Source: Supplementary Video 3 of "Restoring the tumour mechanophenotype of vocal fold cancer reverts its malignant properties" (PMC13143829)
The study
The authors compare patient-derived vocal fold cancer cell lines from an early (T1, mobile vocal fold) and an advanced (T3, immobile vocal fold) tumour, and test how matrix stiffness, adhesion receptors and mechanical stimulation affect their behaviour.

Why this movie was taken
It is one of a set filming T1 or T3 cells on soft (0.5 kPa) gel, stiff (50 kPa) gel or plastic. Here, T1 cells (UT-SCC-11, human glottic laryngeal squamous cell carcinoma) were seeded sparsely as single cells on a 50-kPa hydrogel coated with collagen I and fibronectin. No drug treatment or fluorescent marker is described; the frames are greyscale transmitted-light images. Single panel, Incucyte ZOOM, ×10 objective, one image every 2 h for 116 h according to the caption (the methods give 96 h for this assay). The methods say the medium was changed every second day. No clock or scale bar is visible in the supplied frames.

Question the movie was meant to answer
How do T1 cells grow and spread over several days on a stiff, matrix-coated substrate?

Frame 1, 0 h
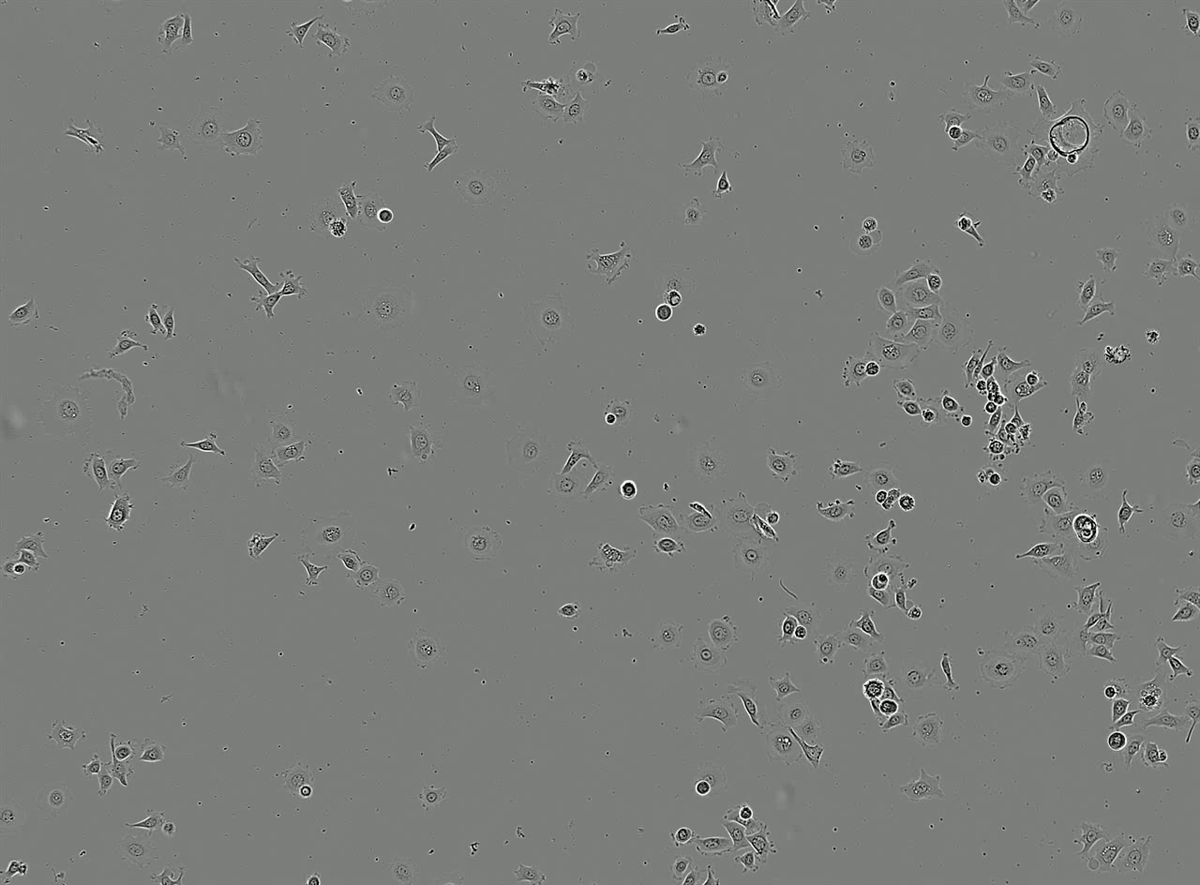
These are squamous carcinoma cells from an early glottic tumour, epithelial cells that normally hold to one another through cadherin junctions and to matrix through integrins. Collagen I and fibronectin offer ligands for integrins, and in other adherent cells a stiff substrate lets actomyosin pull against those bonds, so focal adhesions mature, the cell flattens, and growth signalling is favoured. The experiment asks what sparse T1 cells do with such a 50-kPa surface over days: whether they stay single, wander, or divide into cohesive colonies.

At the first image the cells have already attached, and many have spread, so filming began some time after seeding. Several lie fully flattened, with a thin, broad skirt of lamella around a central nucleus with visible nucleoli, which suggests firm adhesion without a dominant direction of travel. Others are angular or spindle-shaped, drawn out between a few anchorage points and probably polarised for migration. Scattered round, refractile cells are either weakly attached, in mitosis or dying; one still image cannot separate these. Most cells are alone or in twos and threes, with denser clusters on one side of the field, probably from uneven seeding, leaving most of the matrix open for growth.

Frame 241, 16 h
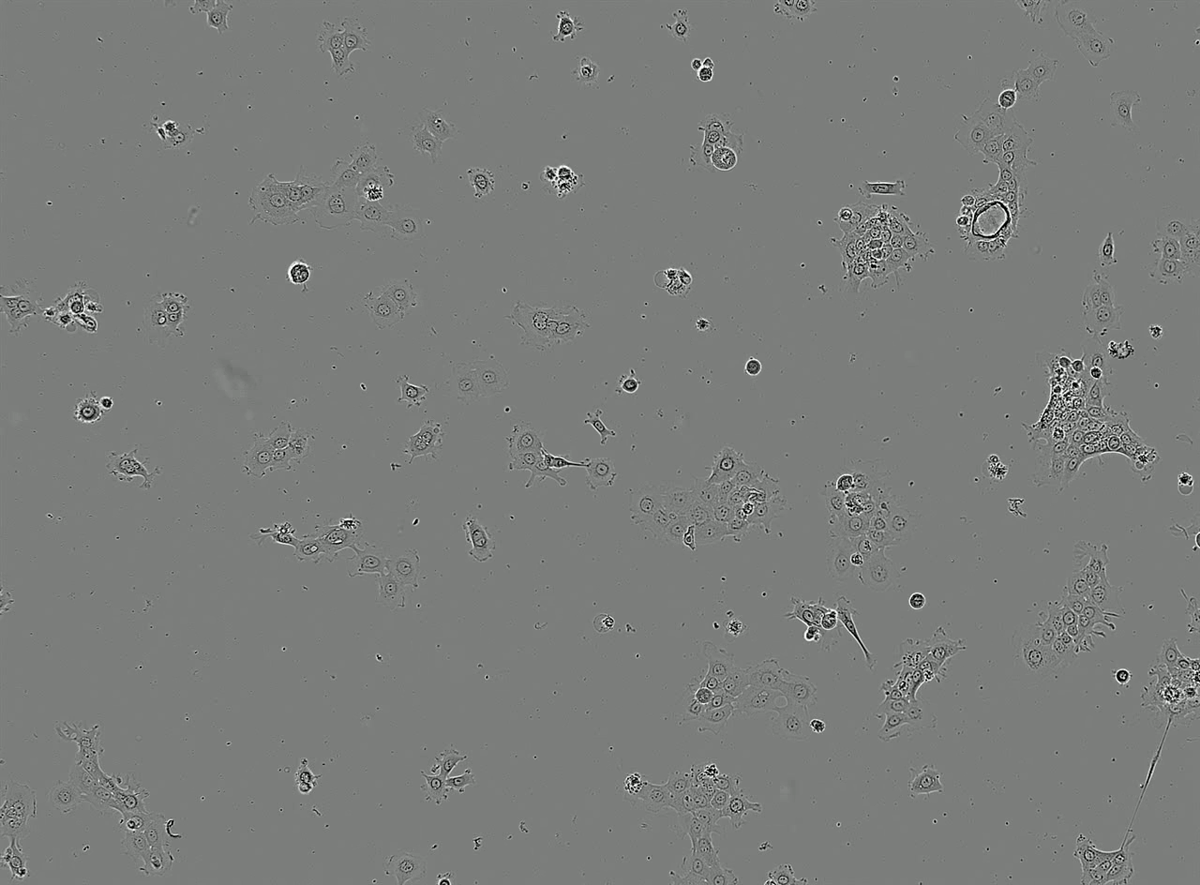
The T1 cells are assembling into cohesive islands, mainly by moving together. Between 3 and 8 h, loosely spaced neighbours close up into sheets while the matrix around them empties. This gathering is too fast and too local for division alone, though some division may add to it. Chance collisions followed by cadherin adhesion probably hold the cells together, with actomyosin pulling them closer; directed attraction cannot be excluded.

The islands then behave as units. Two in the dense region join by about 11 h and compact, and by 16 h their free edge forms a smooth inward arc, as expected if a contractile actin cable spans anchored corners. Thin, taut strands link some separating groups; one had disappeared by 16 h, so it broke or retracted. Cells around the large ring-shaped object carry it along while nearby debris stays put, evidence of collective traction. Rounded, refractile cells collect on several islands, possibly dividing, extruded or dying.

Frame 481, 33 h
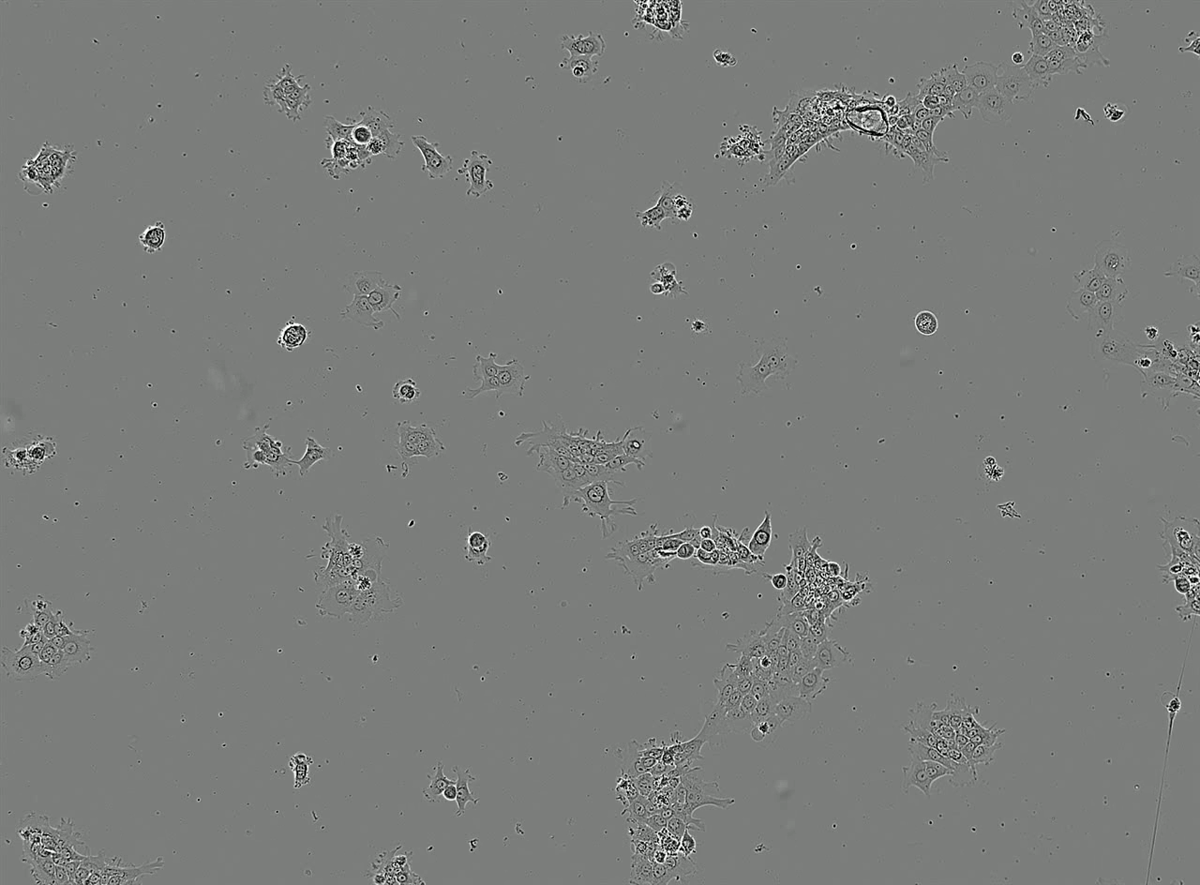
The T1 islands now merge into multicellular chains that move and contract as units, so coarsening, more than proliferation, reshapes the population. A compact island already reaches the cells around the ring-shaped object through a drawn-out cell at 20 h and is fused with them by 24 h. Their shared free edge then bows into a concave arc, again consistent with actomyosin tension borne across cadherin junctions. This group keeps advancing with the now narrower ring while debris nearby stays fixed, and from about 29 h it moves at least twice as fast as before. A rear adhesion probably gave way, or joined neighbours pulled harder.

Elsewhere, islands link into a long chain, one spread sheet draws into a narrow band by 30 h, and the dense colony stretches and largely leaves the field. Division cannot be ruled out, but the covered area falls, from about 25% to 21% of the field, through both compaction and cells leaving. One rounded cell stays unspread and nearly still from 22 to 33 h, too long for ordinary mitosis; it is probably poorly attached, arrested or dying.

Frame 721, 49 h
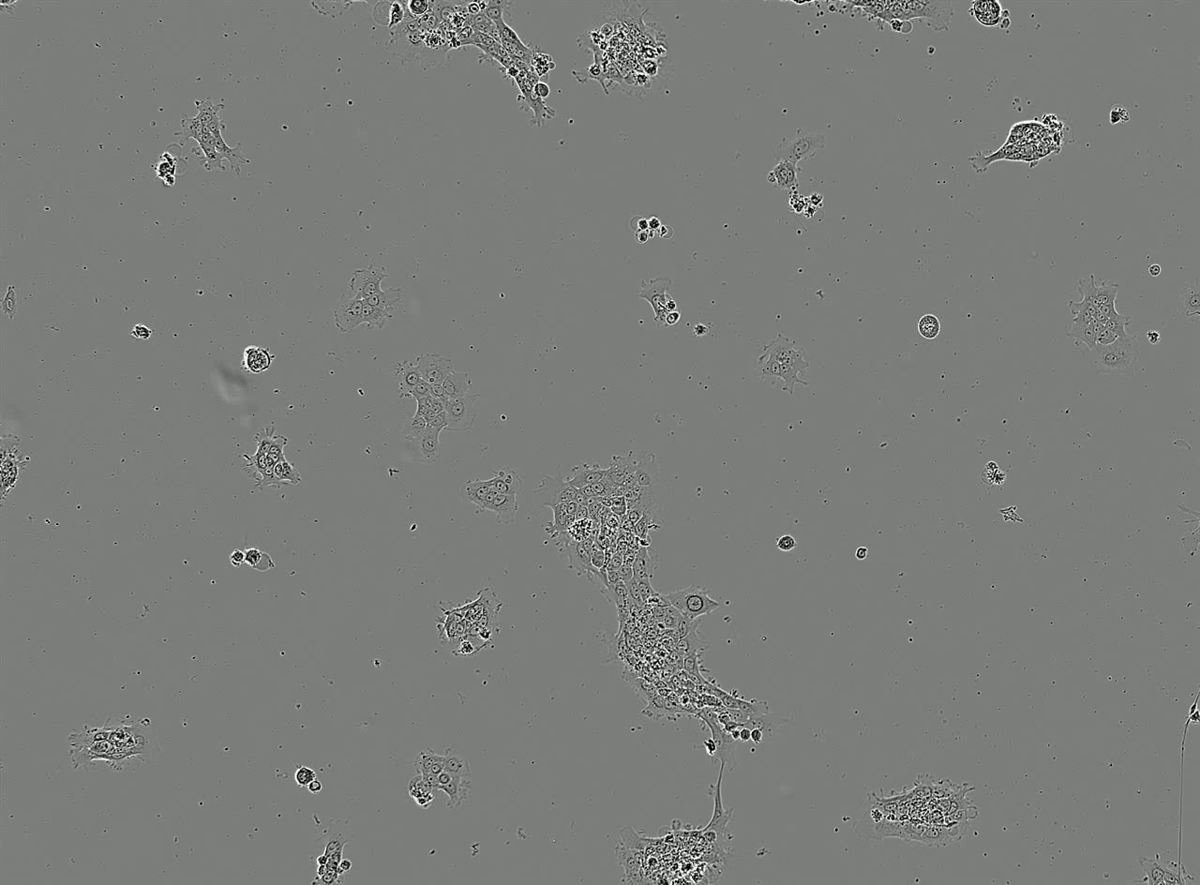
The T1 islands keep coarsening, and their tension now both straightens and breaks chains. Four neighbouring groups in the middle join end to end between about 35 and 43 h. Their bent chain then straightens into one diagonal column by 49 h, as expected if actomyosin pull passes from cell to cell through cadherin junctions. The colony beyond its lower end stays tethered only by cells drawn out into a long, thin strand. The chain beside the ring-shaped object gives way between 41 and 43 h: one part travels out of view, while the other contracts into a dense, refractile mass, so cohesion has a limit.

Division probably now contributes. A small, rounded group spreads after 33 h and holds about four cells by 49 h, with no visible arrivals. Another island rounds up at 43–46 h, then respreads with apparently more cells, though separation of overlapping cells could mimic this. The long-lived round cell remains unspread, further weakening mitosis as its explanation.

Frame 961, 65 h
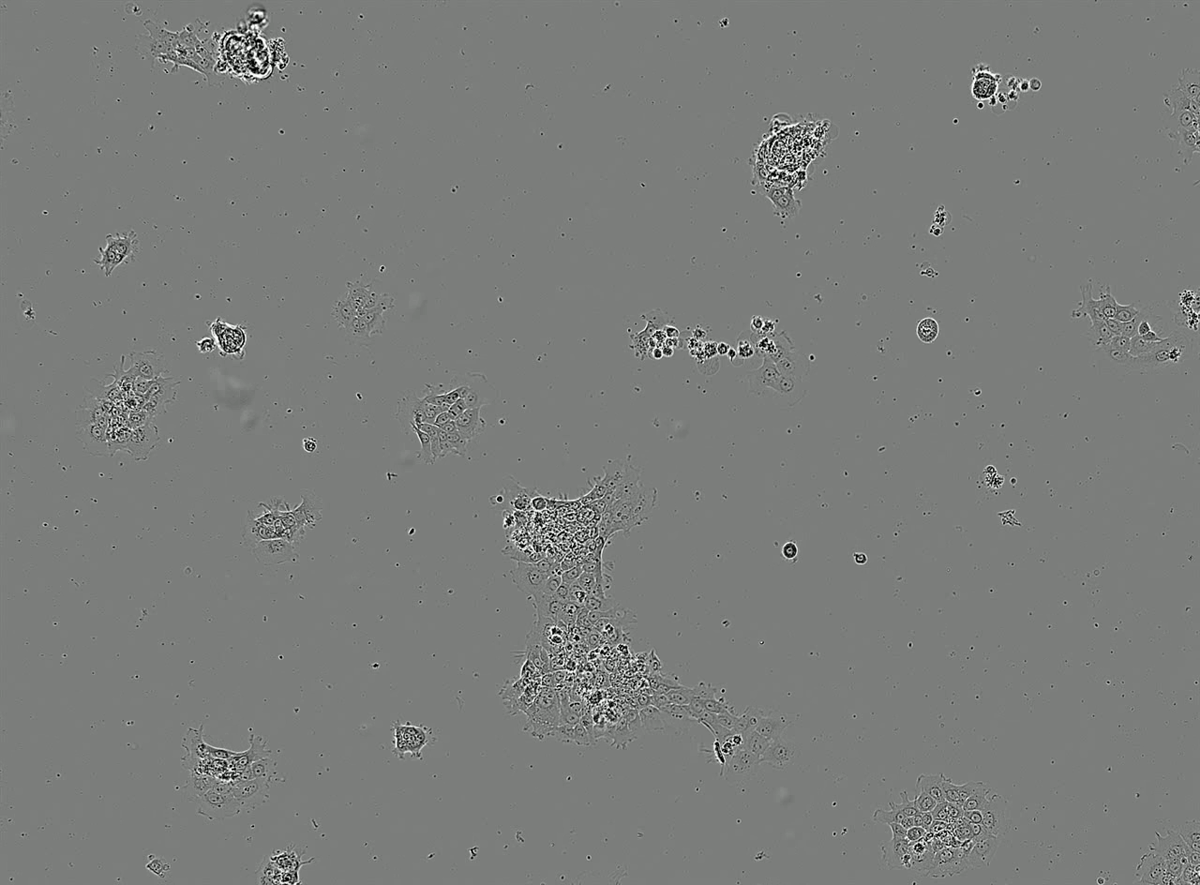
The T1 population now coarsens by capture. The tether from the central column snaps by 51 h, and the colony below then leaves view. By 51 h the column has also bridged to the roughly four-cell island beside its upper end. Their shared edge bows inward by 57–60 h, and the captured arm is reeled into a dense mass by 65 h, consistent with actomyosin contraction across new cadherin junctions. Another island approaches gradually and is joined by 62–65 h; whether it was attracted or merely wandered is unclear. At its lower end the column meanwhile draws out a second arm of its own cells, which spreads at its tip.

Contraction goes further in a chain at the upper border, which collapses into a blebbing ball by 55 h and moves out. A similar ball, probably the same one, lies there at 65 h with flat cells attached. Compaction is also reversible: the refractile mass formed after the earlier break trails a long tail at 54 h, then appears to respread by 57 h while moving out. The broad island near the lower border enlarges with more visible cells and no evident arrivals, suggesting division plus spreading. More refractile cells collect on the central colony, perhaps dividing or extruded. The isolated round cell remains unspread.

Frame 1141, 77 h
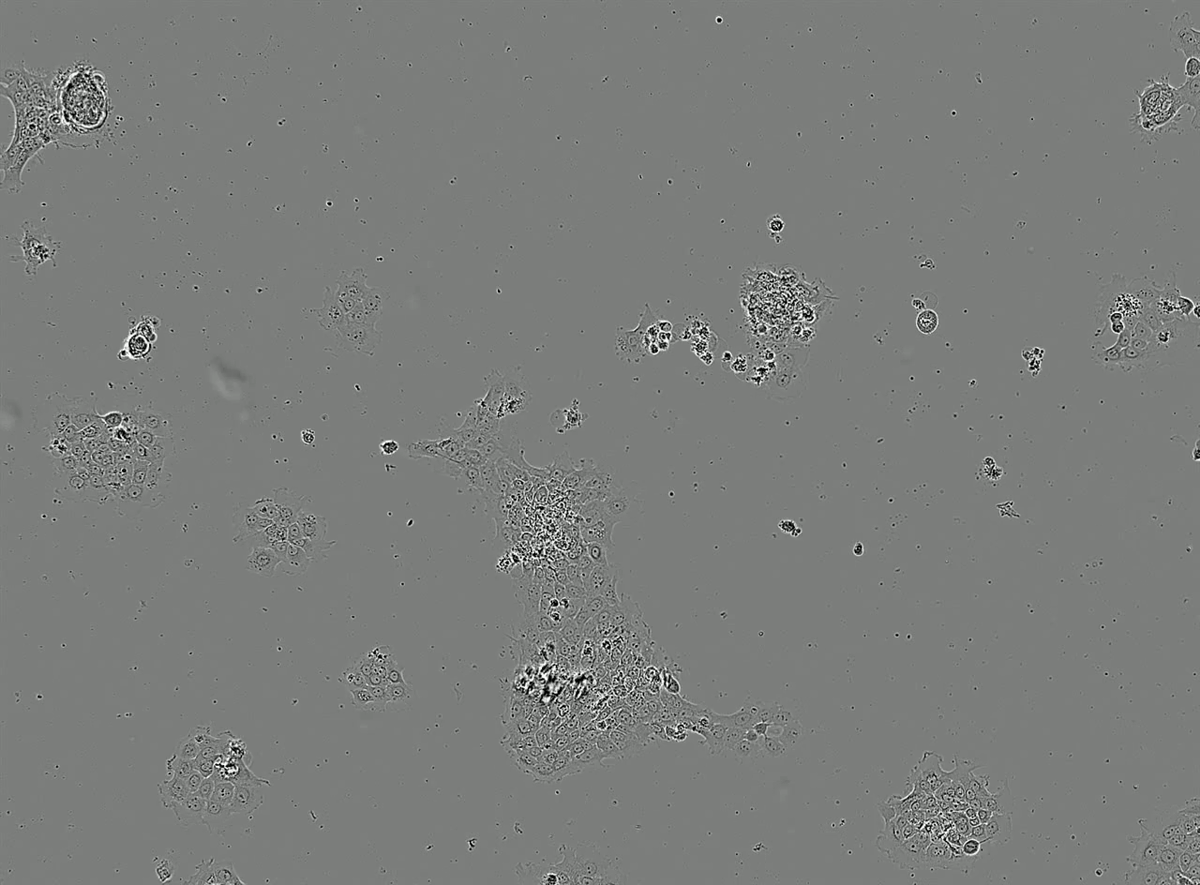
The T1 islands keep coarsening, but growth now visibly accompanies capture. The island above the central column rounds out of its flat shape from 67 h, pulls itself into a few-armed form and creeps toward the column; their margins meet at 73–75 h and are one sheet by 77 h. It changes shape before contact, so active migration, not just reeling-in, brings the groups together. The refractile colony above the short row of rounded cells likewise travels toward a small spread group at the end of that row and meets it. The compact cell ball near the upper border, a solid aggregate and not the hollow ring that left the field at about 49 h, draws in its flat fringe by 69 h. By 77 h it touches a sheet entering the field, which already has a concave free edge.

The column's narrow waist fills out, and several separate islands hold more visible cells without evident arrivals, so division plus spreading is probable. A compact island below them opens into a flat sheet by about 71 h, again showing reversible contraction. Refractile cells pile up on the lower column, which may reflect crowding, extrusion or death. One isolated round cell becomes an irregular cluster from about 71 h, more suggestive of fragmentation than spreading daughters.

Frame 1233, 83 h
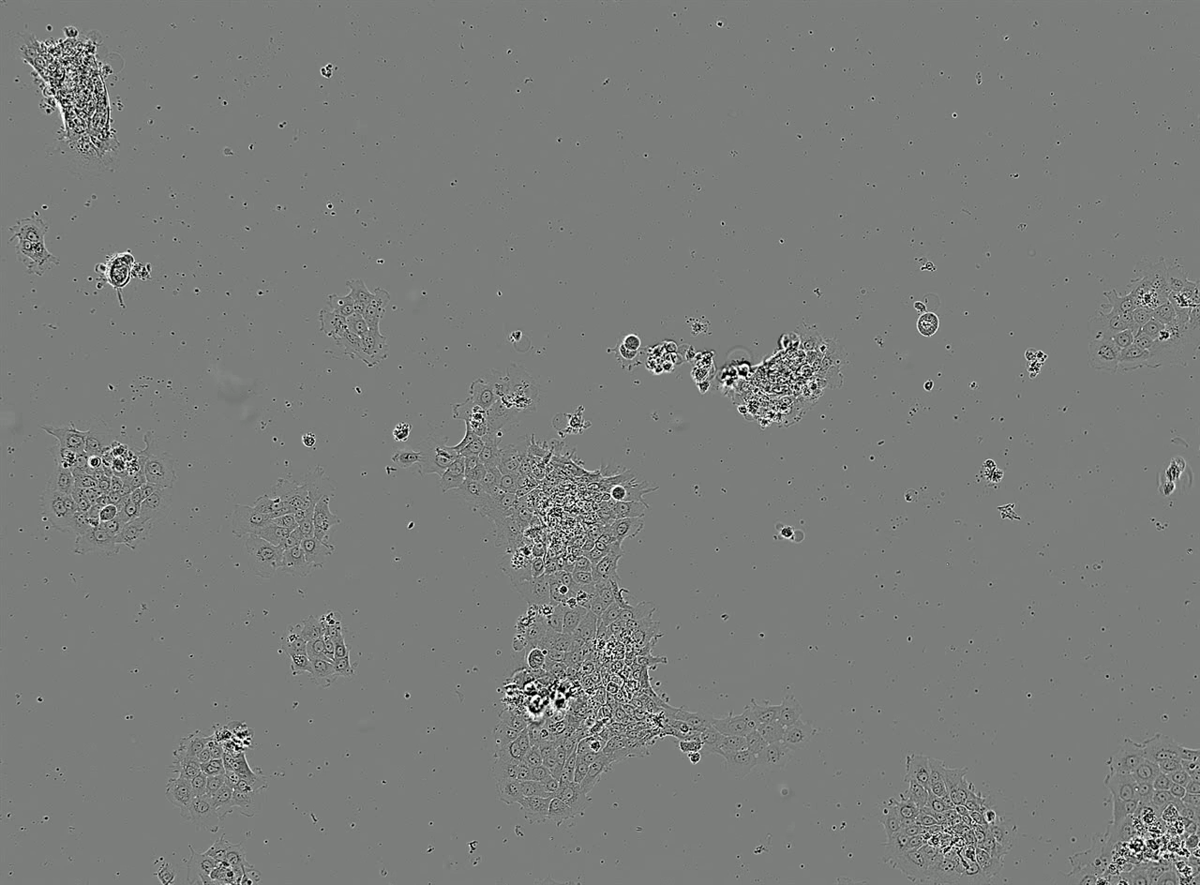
Tension again overcomes the T1 cells' hold on matrix. First the compact ball dissolves into the sheet it has just touched: by 79 h its outline is gone and its cells lie flattened in the joint mass, so adhesion and new junctions briefly win over compaction. By 81 h that sheet loses its anchorage beyond the field and collapses into a thick, straight-sided band, as expected if actomyosin shortens a cohesive sheet once its rear adhesions fail.

At the central column, a tip cell stretches along the captured island at 79 h and is separate by 81 h, so single cells can also break away. The column itself holds its place. Within its upper part, a large round cell appears at 79 h and is gone by 81 h, brief enough for mitosis; another stands at the edge at 83 h.

The small island beside the column crawls away from it, which argues against universal attraction. The refractile colony draws toward the rounded clusters, while the spread cells at their far end round up by 83 h, dividing or detaching.

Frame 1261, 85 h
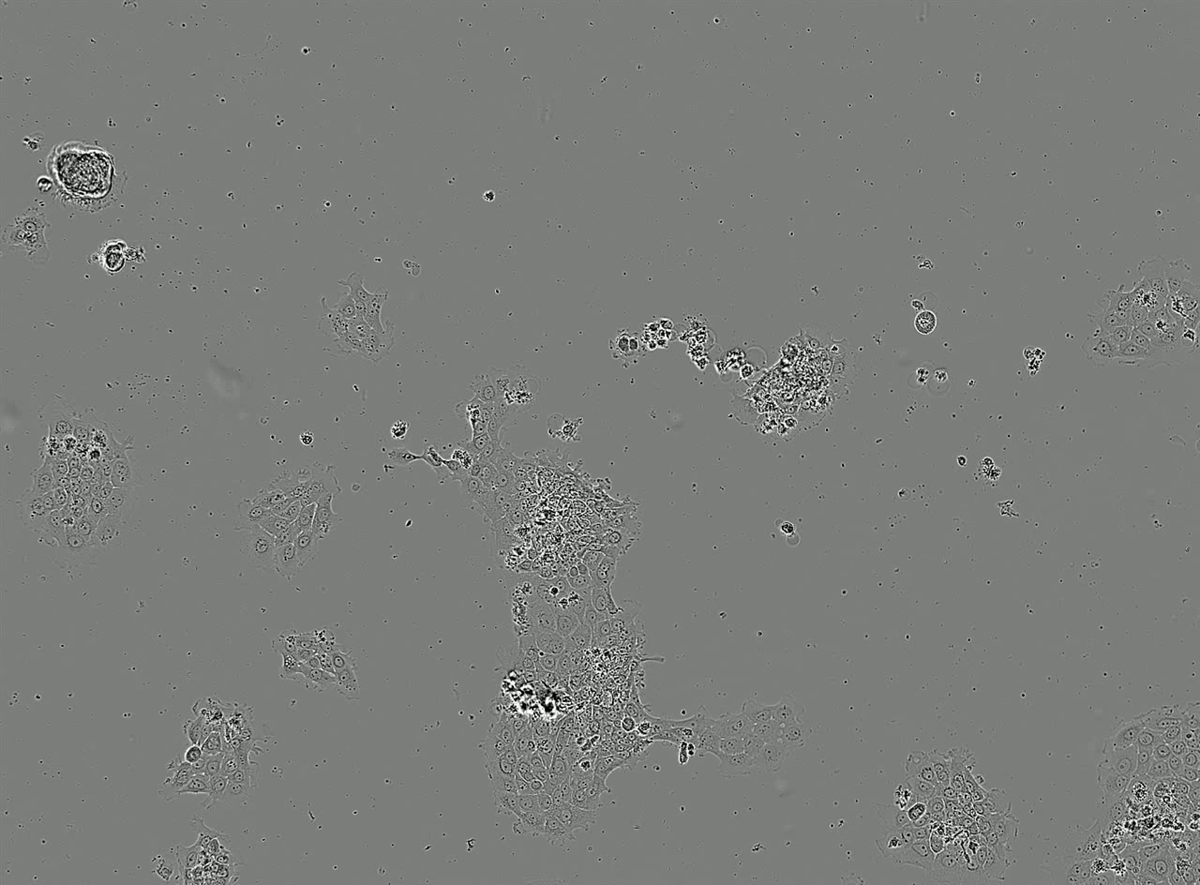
The contracted band of T1 cells now loses its remaining grip along most of its length and snaps into a compact, smooth-edged spheroid within 2 h. It gathers at and beyond the band's lower end, as expected if the upper adhesions failed while attachments below held. Cadherin junctions and actomyosin probably keep it together. Its refractile look need not mean death, since an earlier mass appeared to respread.

In the central column, the round cells at the upper free edge and on the opposite flank near the refractile pile are both gone by 85 h. Such brief rounding supports mitosis, though daughters cannot be traced and detachment remains possible. The column otherwise stays anchored.

The tip cell reported as separate at 81 h is now joined to the column through a second stretched cell, so its escape was incomplete or reversed. Meanwhile the refractile colony spreads a thin margin and draws slightly away from the rounded clusters.

